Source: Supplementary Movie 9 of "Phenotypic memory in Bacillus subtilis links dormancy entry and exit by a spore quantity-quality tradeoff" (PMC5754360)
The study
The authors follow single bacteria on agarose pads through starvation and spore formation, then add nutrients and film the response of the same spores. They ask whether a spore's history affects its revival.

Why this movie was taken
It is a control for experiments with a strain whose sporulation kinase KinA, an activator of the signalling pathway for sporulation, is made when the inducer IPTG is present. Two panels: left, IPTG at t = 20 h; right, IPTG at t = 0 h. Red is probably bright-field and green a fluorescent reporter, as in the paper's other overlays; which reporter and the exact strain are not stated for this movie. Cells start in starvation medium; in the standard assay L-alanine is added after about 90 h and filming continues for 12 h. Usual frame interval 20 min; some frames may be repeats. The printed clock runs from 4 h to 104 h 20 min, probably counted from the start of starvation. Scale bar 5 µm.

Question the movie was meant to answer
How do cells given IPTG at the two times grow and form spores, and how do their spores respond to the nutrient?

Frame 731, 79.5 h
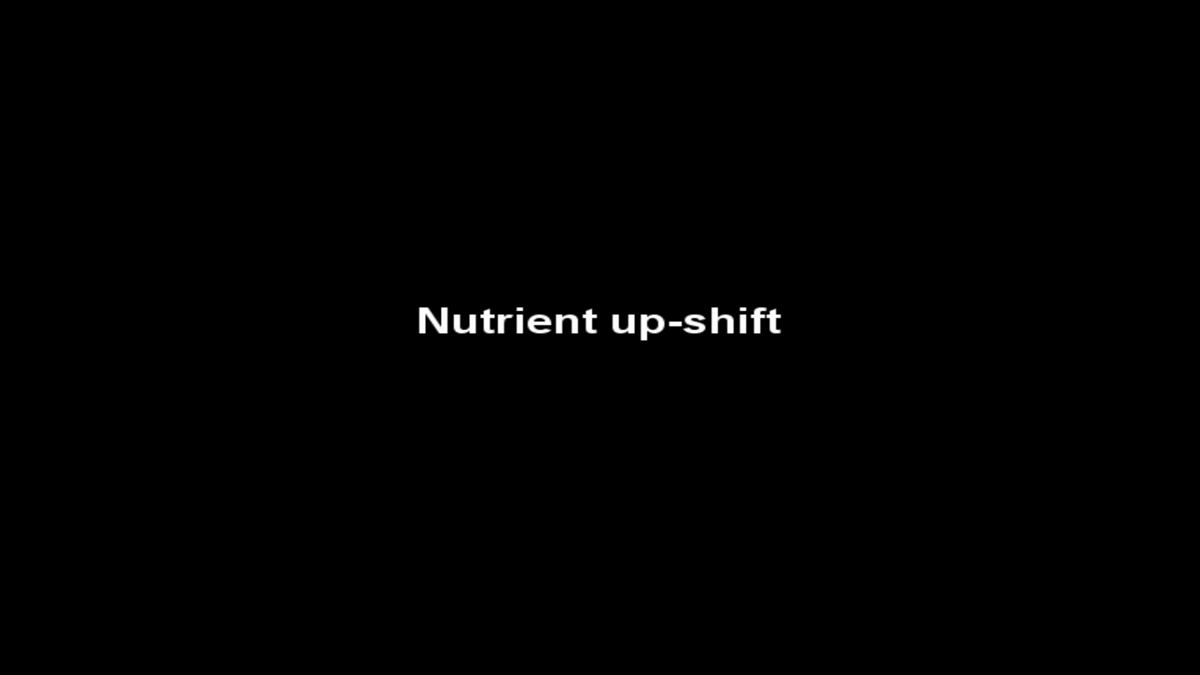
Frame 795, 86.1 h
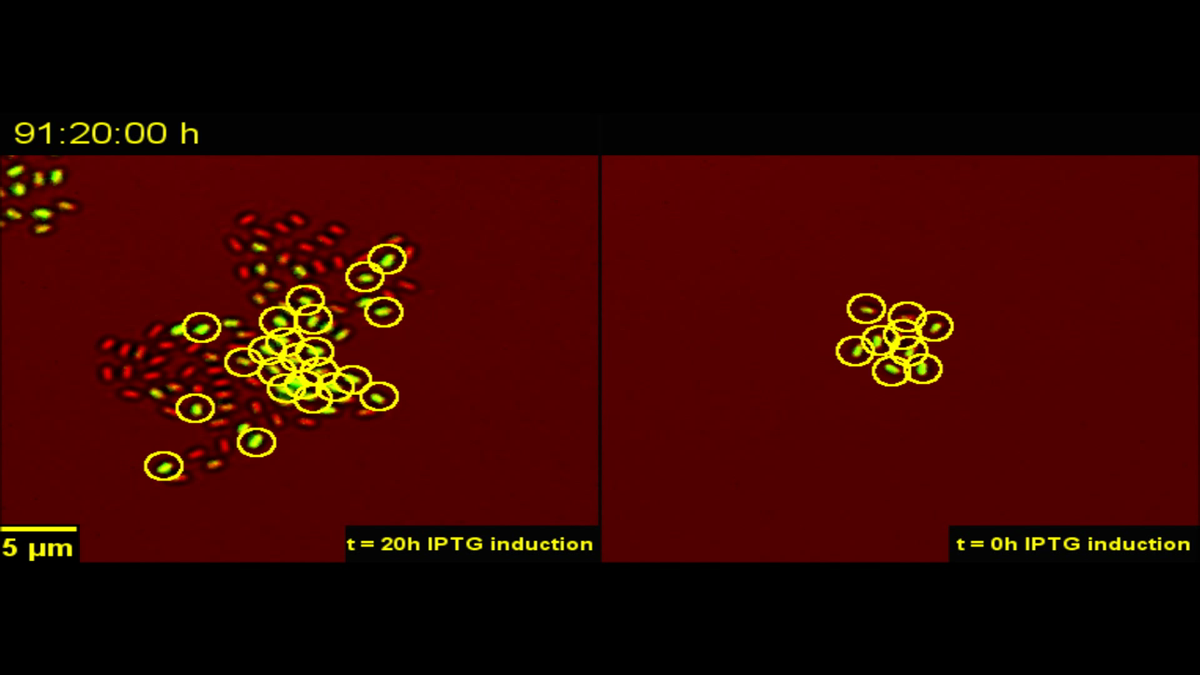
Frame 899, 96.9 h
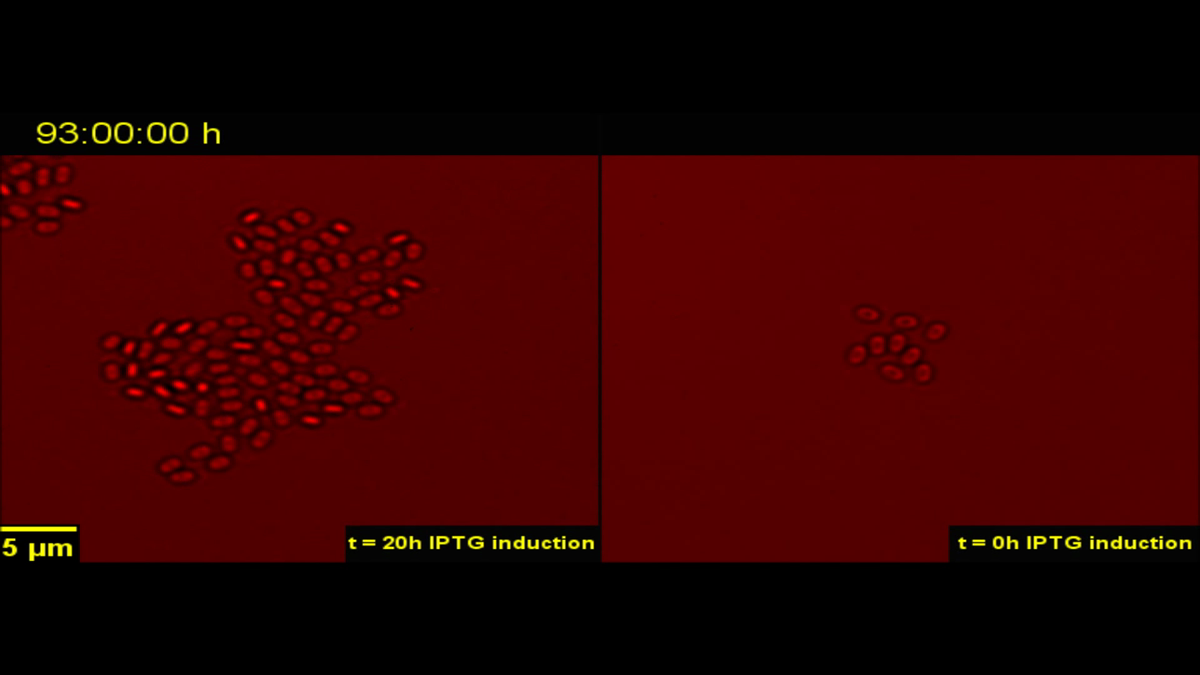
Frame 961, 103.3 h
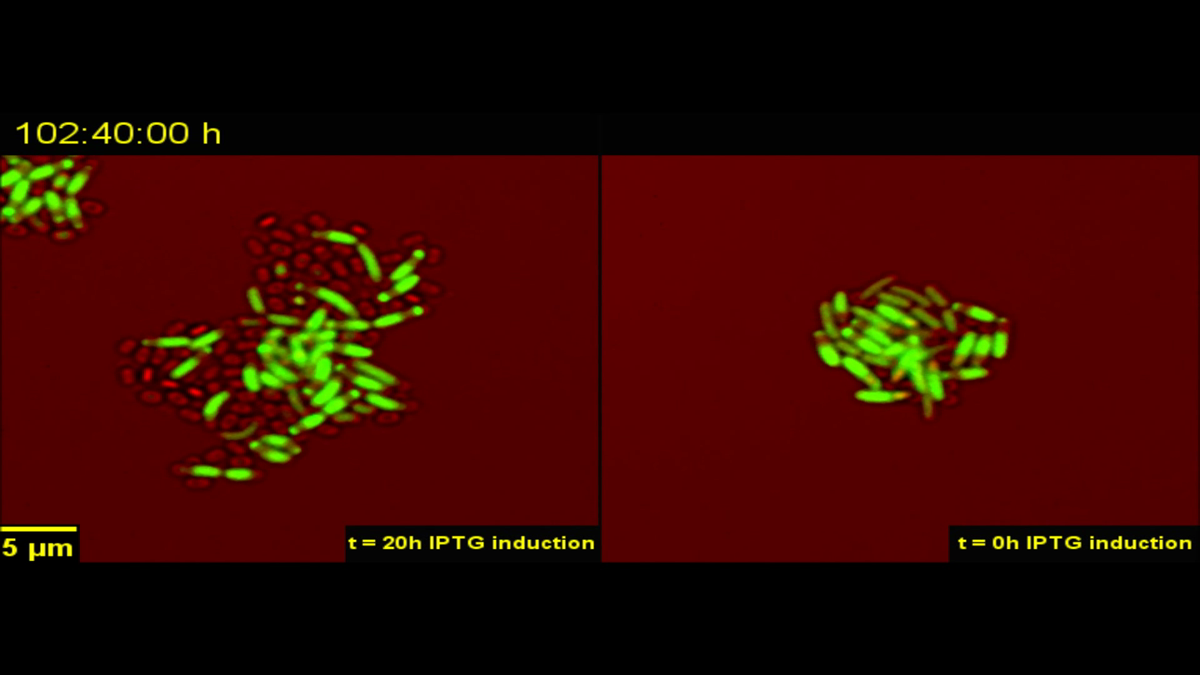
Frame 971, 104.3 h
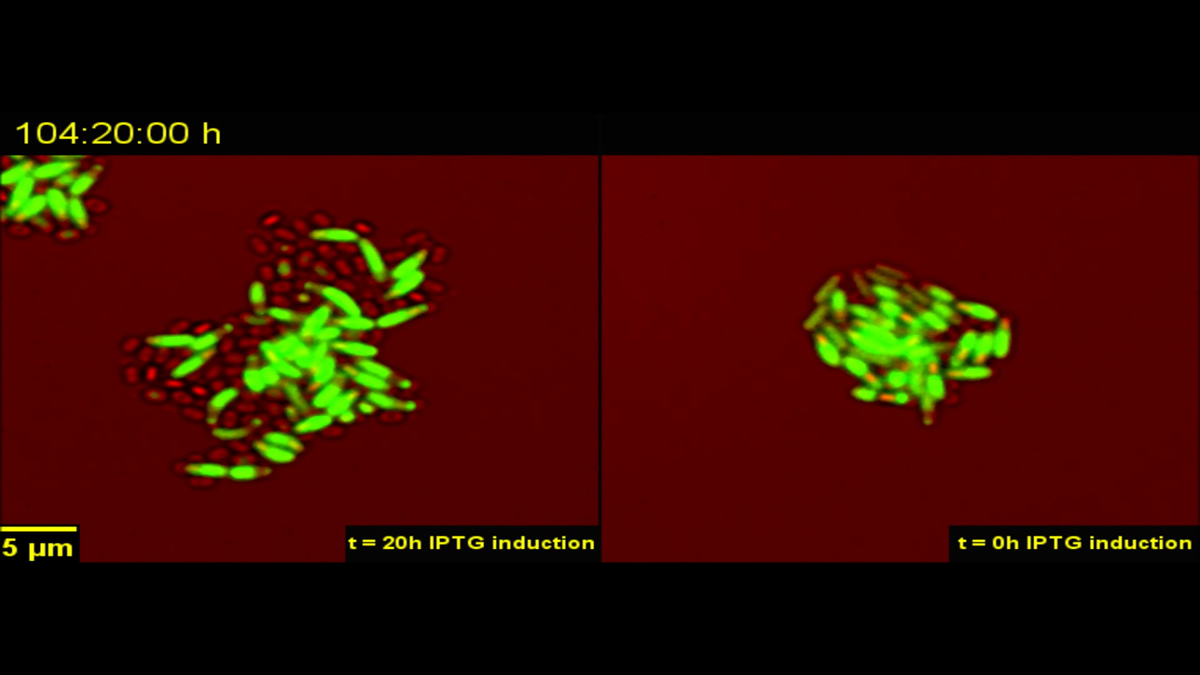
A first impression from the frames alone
A reporter-poor early-IPTG spore still grows out, unlike reporter-poor late spores. Seen: reporter varies about ten-fold among the nine early-IPTG spores and one has very little, yet all nine grow out by 100:00. Reporter-poor second-wave spores in the late group germinate but essentially never elongate. Inference: inherited reporter cannot by itself be the threshold for outgrowth. Formation time, crowding, a different inherited factor or early KinA itself may matter. This is a small internal counterexample to the tidy correlation within the late group.

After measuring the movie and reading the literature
A dim early spore still regrew promptly
In one colony of nine spores formed early because a sporulation switch was turned on, the spore with the least carried-over fluorescent enzyme (1 of 9) still regrew and was among the first to start, although none of 54 similarly dim or dim-to-middling spores in a comparison colony was marked as regrowing.

Untested first: native Ald per spore, raw calibrated intensities and more early-induced colonies are all unavailable here. What follows is one colony of nine spores, seen through a clipped and saturated display.

The paper proposes that a spore inherits alanine dehydrogenase (Ald) from its parent, and that late spores inherit less and so fail to grow out on L-alanine. Movie 9 is its KinA control. The first reader noticed that a dim spore in the early-induced colony grew out anyway.

It did. Before nutrient the nine early spores span 2562 to 23173 display units. The poorest stays poorest for about 70 h, median 3418 against at least 9350 for each of the others, while its phase image follows the shared focus changes. All nine are circled by the authors. The dim one is among the first to make new reporter, at 95:40 h, and becomes a rod; a brighter one is last. In the late-induced colony the poorest circled spore reads 12654. None of 54 spores below 12500 is circled, though one at 7859 lights up and lengthens slightly, so 'essentially never elongate' is a little too strong.

Birth adds a twist. The dim spore was the last of nine to turn phase-bright, about 14:40 h: late within its group, early relative to the second wave. Approximate backtracking finds nine early-born left spores below 12500, none circled, but the tracking slips and the 7859 spore is among them, so whether birth time alone suffices stays open.

The narrow claim, that displayed reporter level does not alone set one cut-off in this movie, rests on 1 of 9 spores clearly and 3 of 9 more loosely. Across panels it also assumes comparable display scales: vegetative saturation agrees in frames 17-41 but not in frames 1-13. A claim about inherited enzyme does not follow. Ald-mCherry is an extra copy with no ald deletion listed, so untagged Ald is probably present. A noisy or partly lost reporter is the simplest reading (inference, about 0.5), but I could not fix when the spore became dim: summed green early on is mixed with mother-cell light. Early KinA and crowding remain possible.

It does not repeat in the one testable movie: about ten circled spores in Movie 6, none near-black.

The paper, the nearest known work, claims a correlation and a contribution by Ald, expects other factors and plots means. Its legend calls all early KinA spores highly fluorescent; one of nine here is not. This is a small exception to a correlation, not a refutation.

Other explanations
(1) Panel display or background difference makes the right spore look too dim against the left. For: separate fields; phase background 84 vs 80 after up-shift; vegetative brightness differs in frames 1-13. Against: needs about 2-fold in peak or 5-fold in sum; similar saturation from frame 17; colony-mates are bright. 0.2 for cancelling the between-panel contrast; it cannot erase the within-panel result.
(2) Formation time alone, through another factor. For: all nine early spores grew. Against: the poorest was last-born yet among the first out; 0 of 9 left spores tracked as early-born and below 12500 were circled, but that tracking is approximate and 1 of the 9 (7859) began to grow, so this test is weak. 0.1.
(3) Early KinA itself lowers the requirement. For: contrast with the left panel. Against: one colony; the authors' late KinA induction did not rescue late spores (does not test early induction); elsewhere kinA overexpression delays germination. 0.08.
(4) Crowding, 9 spores vs about 90. For: colony size differs. Against: many left outgrowers are in the crowded centre; paper finds them at centre and edge. 0.08.
(5) Focus or thin spore accounts for the dimness. For: lowest phase peak of the nine. Against: 3- to 6-fold lower green through many focus changes. 0.04.

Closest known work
Nearest: PMC5754360 (opened, source): same strain and assay; Ald-rich early groups revive more. What is left as new is only one dim early outgrower that its legend overlooks.
PMC7352945 (opened, passages): kinA overexpression changes spore proteome and coat/cortex and delays germination and burst, so KinA may have effects of its own; no reporter-by-spore outgrowth test in the passages read.
PMC7407067 (opened, passages): MalS-GFP in germinating spores; a rise in signal need not mean protein synthesis, a caution on fluorescence as amount.
PMC3607599 (abstract only): outgrowth of single spores is heterogeneous.

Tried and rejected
Single-frame defocus: rejected. Dim spore is a post-20 h spore: rejected, though it is the last-born of nine. Panel gain: not excluded without raw data. Relation of fluorescence to outgrowth order in the nine: none, n = 9, saturated. Movie 6 circle detection failed; only two circles were matched, so the rank test printed there (p 0.056) is not used. Left backtracking by nearest peaks slips: several labels sit off their spores, and 4 of 52 spores called late were circled, contrary to the paper's 'none', probably tracking errors.

